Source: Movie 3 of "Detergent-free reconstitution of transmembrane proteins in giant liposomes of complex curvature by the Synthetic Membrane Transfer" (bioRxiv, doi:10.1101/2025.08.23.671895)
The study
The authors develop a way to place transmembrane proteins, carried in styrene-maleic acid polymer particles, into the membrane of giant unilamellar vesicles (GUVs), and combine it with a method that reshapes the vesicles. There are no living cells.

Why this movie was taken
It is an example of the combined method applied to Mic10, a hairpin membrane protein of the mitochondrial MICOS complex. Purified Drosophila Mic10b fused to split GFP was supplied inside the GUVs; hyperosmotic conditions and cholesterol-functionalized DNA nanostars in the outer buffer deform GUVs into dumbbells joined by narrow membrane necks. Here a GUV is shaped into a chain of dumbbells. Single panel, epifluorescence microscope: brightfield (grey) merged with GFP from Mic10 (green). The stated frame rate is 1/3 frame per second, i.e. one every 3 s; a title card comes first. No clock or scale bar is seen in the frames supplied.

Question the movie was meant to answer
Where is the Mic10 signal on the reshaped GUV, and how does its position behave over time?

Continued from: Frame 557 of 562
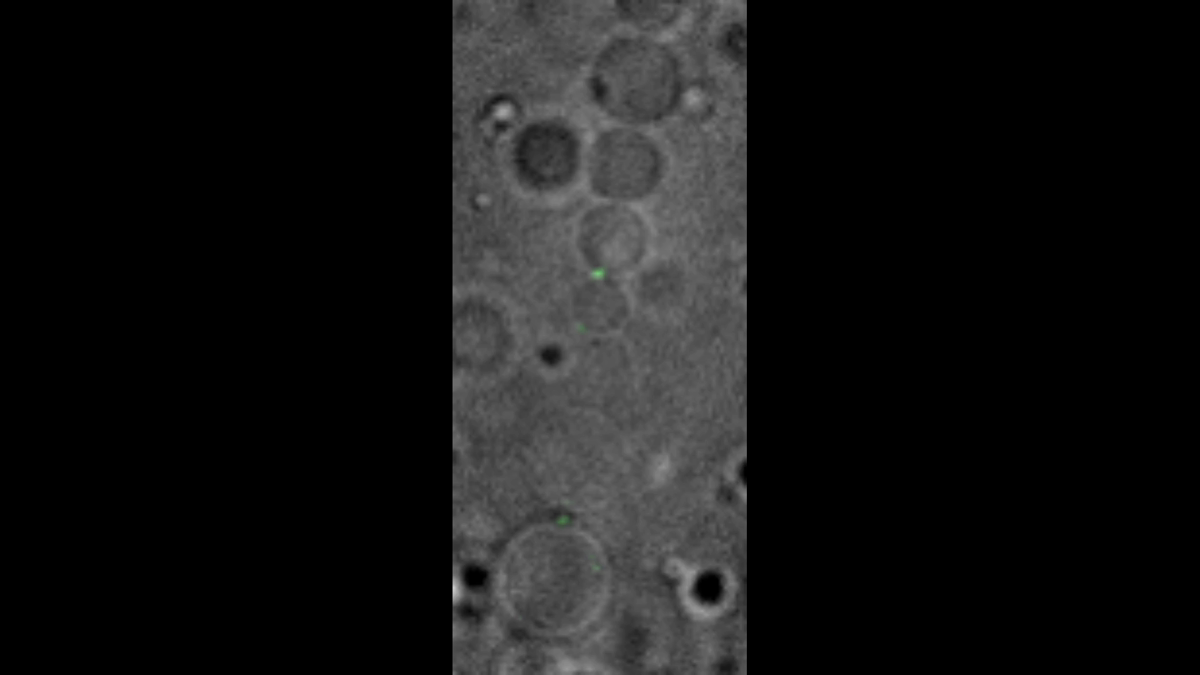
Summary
This cell-free system models a mitochondrial crista junction. Osmotic water loss gives a giant vesicle spare membrane, and DNA nanostars anchored in its outer leaflet favour the curvature that folds it into lobes joined by narrow necks, which they can do without Mic10 (PMC9878720). Mic10, supplied from the lumen, inserts into this membrane and is reported by split GFP. The title card fills the frames until about frame 200. At frame 203 the chain is already shaped, with Mic10 in compact clusters at some junctions and almost none along the lobe outlines. Each 3 s exposure is held for six frames, so the chain is followed to frame 557 for about 3 minutes. It drifts by more than half the width of its broad lobe and tilts, but no tracked lobes visibly merge or separate, and the distance between the lower small-lobe cluster and the largest cluster varies by only about 1.5%. Clusters at both ends of the smallest lobe and above the broad lobe repeatedly fade and return (frames 275, 419 and 557). Movement through focus explains this best, because bleaching would not restore signal, although bleaching may add to the weaker signal in the second half. What holds the clusters in place is not shown.

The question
Mic10 is concentrated in spots at several junctions between lobes, and three of these sites keep or regain their clusters for about 3 minutes while moving with the chain. Frame 203 shows the pattern, frames 275 and 419 show persistence, and frame 557 shows Mic10 still at all three sites, though faintly at two. The movie answers location and retention over minutes fairly clearly, but only partly overall. On a spherical GUV in the same study (Movie 1), Mic10 clusters rearrange along the membrane between 3 s exposures, so staying put is a property of the junction and not of clustering alone. Epifluorescence does not resolve the necks, focus changes hide clusters intermittently, and brief off-neck spots prevent a claim of strict confinement. How clusters arrived, and whether their molecules exchange, cannot be seen.

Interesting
1. Mic10 loading is very uneven between junctions. Nearly every junction flashes at least once, but the one between the two lobes above the broad lobe stays almost dark even when both lobes are sharp and its neighbours are bright (around frames 257 to 287); over the movie it gives about a twentieth of the signal of the largest site. Similar necks may therefore fill by rare capture of whole clusters. I am fairly sure of the inequality, less of its cause, since neck width may differ. Confocal stacks and neck-size measurements would test it.

2. Lobe outlines stay almost dark, so little Mic10 may be free to diffuse, although the display hides weak signal. Since clusters move freely on spherical GUVs, those at necks may prefer saddle curvature or be wedged in the constriction; necks made with nanostars were estimated elsewhere at about 26 nm (PMC9878720). The authors report that maltoporin, another membrane protein, is not enriched at necks, which argues against a general neck effect but not against trapping of large clusters. Bleaching single clusters, and Mic10 with a mutated glycine-rich oligomerization motif, would separate exchange from trapping.

3. Lobes have at least three sizes: junction-to-junction lengths run from the smallest lobe to about twice that in the broad one, with others between. Theory for connected spheres with uniform membrane allows at most two radii (PMC10784401), so this chain may be kinetically trapped, have non-uniform membrane, or include separate vesicles adhering through nanostars. In earlier work lipids flowed between lobes in 81% of such dumbbells (PMC9878720), so adhesion is possible but less likely. My confidence is moderate for the sizes and low for the cause. Three-dimensional imaging, plus photobleaching a lipid dye in one lobe, would decide.

